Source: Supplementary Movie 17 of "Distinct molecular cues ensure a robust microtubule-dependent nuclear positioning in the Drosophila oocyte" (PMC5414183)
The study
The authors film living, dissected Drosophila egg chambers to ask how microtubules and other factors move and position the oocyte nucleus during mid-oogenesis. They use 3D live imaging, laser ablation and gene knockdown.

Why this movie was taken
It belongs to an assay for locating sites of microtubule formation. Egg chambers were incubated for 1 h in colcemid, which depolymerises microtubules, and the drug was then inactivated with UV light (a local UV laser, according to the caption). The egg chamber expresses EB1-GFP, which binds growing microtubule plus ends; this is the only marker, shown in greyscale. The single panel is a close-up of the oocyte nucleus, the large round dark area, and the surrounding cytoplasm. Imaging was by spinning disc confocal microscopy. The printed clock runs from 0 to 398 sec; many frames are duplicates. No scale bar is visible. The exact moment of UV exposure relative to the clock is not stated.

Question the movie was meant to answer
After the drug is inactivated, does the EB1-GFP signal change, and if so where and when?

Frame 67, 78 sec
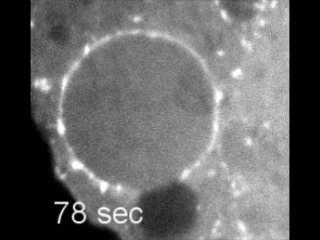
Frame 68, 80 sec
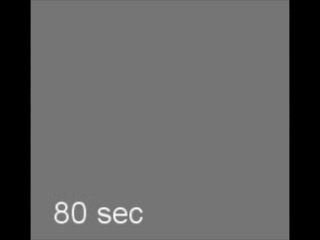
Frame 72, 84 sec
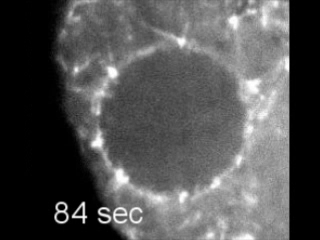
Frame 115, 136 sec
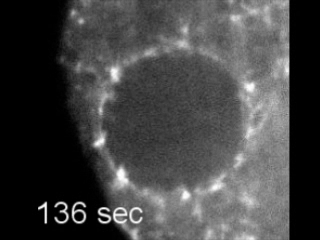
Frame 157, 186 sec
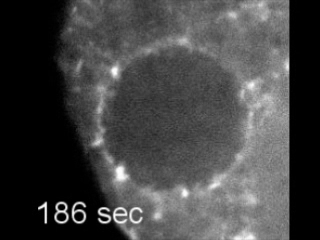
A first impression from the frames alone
A few fixed envelope sites fire outward EB1 streaks repeatedly, three of them within about 10 sec. Seen: after the blank, bright EB1 tips leave stationary foci and travel outward (about 110-122 sec at the upper shoulder, 124-136 sec at the top, 146-158 sec at three foci). The brightest cortex-facing focus also extends spurs at about 112-124 and 192 sec. The stretches of envelope between foci fire less visibly. Known: EB1 binds growing plus ends, so outward tips mean minus ends at or near the foci. Inference: the envelope carries discrete, re-usable microtubule-organising sites rather than uniform activity. The near coincidence could reflect a shared pool of freed tubulin, or chance.

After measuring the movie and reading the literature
Two spots on egg nucleus regrow microtubules repeatedly
In one fly oocyte, after a microtubule-destroying drug was switched off, two of nine tested bright spots on the nucleus each sent out growing microtubule tips more than once, not detectably in step, and the last third of the movie is a replay with the clock still running.

The oocyte nucleus in this movie is ringed by bright EB1-GFP spots. Do individual spots launch microtubules more than once, and do they act together? The decisive tests, 3D tracking and a minus-end or centrosome marker, cannot be run on this one plane and one colour, so anchored minus ends stay an inference.

The usable footage is short. After a blank there are 91 distinct images, printed 84-264 s; all 20 frames sampled later, printed 266-398 s, replay the earlier ones with the clock running. The first reader's window is genuine. Printed 282 s, the time on Fig. 5l, corresponds here to about 100 s, though I could not match the panel numerically.

In the genuine footage two spots send out tips more than once: the upper shoulder at about 108-126 and 146-156 s, the top at about 124-138 and 148-160 s, with oblique kymograph traces. In a lag test these 2 of 9 testable foci (13 detected) exceed every pre-UV sector. Three more pass only a lenient shuffle test, which 6 of 12 pre-UV sectors also pass, and four are not outward, with inward signal strongest at the lower right.

Several results narrow the claim. Three of 11 sectors between foci are as strongly outward, so activity restricted to discrete sites is not shown. There is no outward bias around the whole nucleus, and a general streak filter found equal outward and inward counts. My launch detector also fires at inward sites, so its intervals are not used. Near-coincident firing is no more than chance: mean correlation -0.14, and P=0.44 for at least one triple coincidence, with few events and little power. The brightest cortex-facing spot could not be tested.

The likeliest account, about 60% and for those two spots only, is that each templates several microtubules in turn. Either could be a centrosome; the paper reports most such foci are not, but that marker is absent here.

The source paper already shows multiple envelope nucleation centres and their asymmetry in 23 nuclei, without per-site timing that I found. The nearest paper opened shows fixed cortical foci in this cell and assay emitting 11.5 microtubules per minute each; envelope foci also regrow microtubules in muscle. What is left is repeated emission at two envelope spots in one nucleus. Movie 16 agrees by eye only; Movies 2 and 15 are too slow.

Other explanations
1. Broad envelope nucleation with bright spots as landmarks: for, outward sectors between foci 3 of 11 v 2 of 9 at foci, weak brightness correlation; against, streaks at 218 and 276 deg are rooted on the spot by eye, and bent streaks blur angles. About 25%.
2. Microtubules passing the foci from elsewhere: for, inward signal at 57 and 83 deg, single plane; against at 218 and 276 deg, signal appears at the focus first. About 15% at those two; likely contributes on the lower right.
3. Centrosome identity (not exclusive of the best explanation): no centrosome label in this movie; the paper says most foci are Asl-negative. About 20-25% for either focus being a centrosome.
4. Synchronous firing from a shared tubulin pool: no support, chance suffices; power low with 2-6 events per site. Below 5%.
5. Replay mistaken for repetition: true after printed 264 s, cannot explain repeats within 84-264 s.
6. Flicker, focus or drift: brightness flickers near 116-118 s; shifts at most 0.4 px in the sampled registration and frame-mean removal leave the oblique traces.

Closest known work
Nearest, opened in passages: PMC4943857, same cell type, EB1-GFP, colcemid plus UV; cortical Shot/Patronin foci emit growing microtubules repeatedly, 11.5 per minute per focus. Same: fixed re-used sites. Differs: cortex, many foci counted; it notes Patronin on some nuclear-associated gamma-tubulin foci, probably centrosomes. Left as new: only repeated emission at two envelope spots in one nucleus.
PMC5414183 (source, opened): the same envelope sites, without per-focus dynamics found.
PMC5640514 (passages opened): regrowth from Nesprin-1/Pericentrin foci on muscle nuclei; fixed-cell counts.
PMC12697561 and PMC7349303: search hits, not opened. Parton et al. 2011, cited in a check as origin of the regrowth assay, not opened.

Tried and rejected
Matched line filter, two versions: no outward excess. Shuffle p values: too lenient, since 6 of 12 pre-UV sectors pass; replaced by comparison with the pre-UV maximum. Synchrony by circular shift and random placement: no support, low power. Firing intervals: dropped, because the detector also fires at inward sites. Foci-only activity: not supported (2 of 9 foci v 3 of 11 sectors between). Matching foci before and after UV: plane changes. Repeats after 264 s: replay. Not run: 3D tracks, minus-end or centrosome markers, focus ablation (not available); firing measurement in Movie 16; speed against untreated oocytes (no reference read).

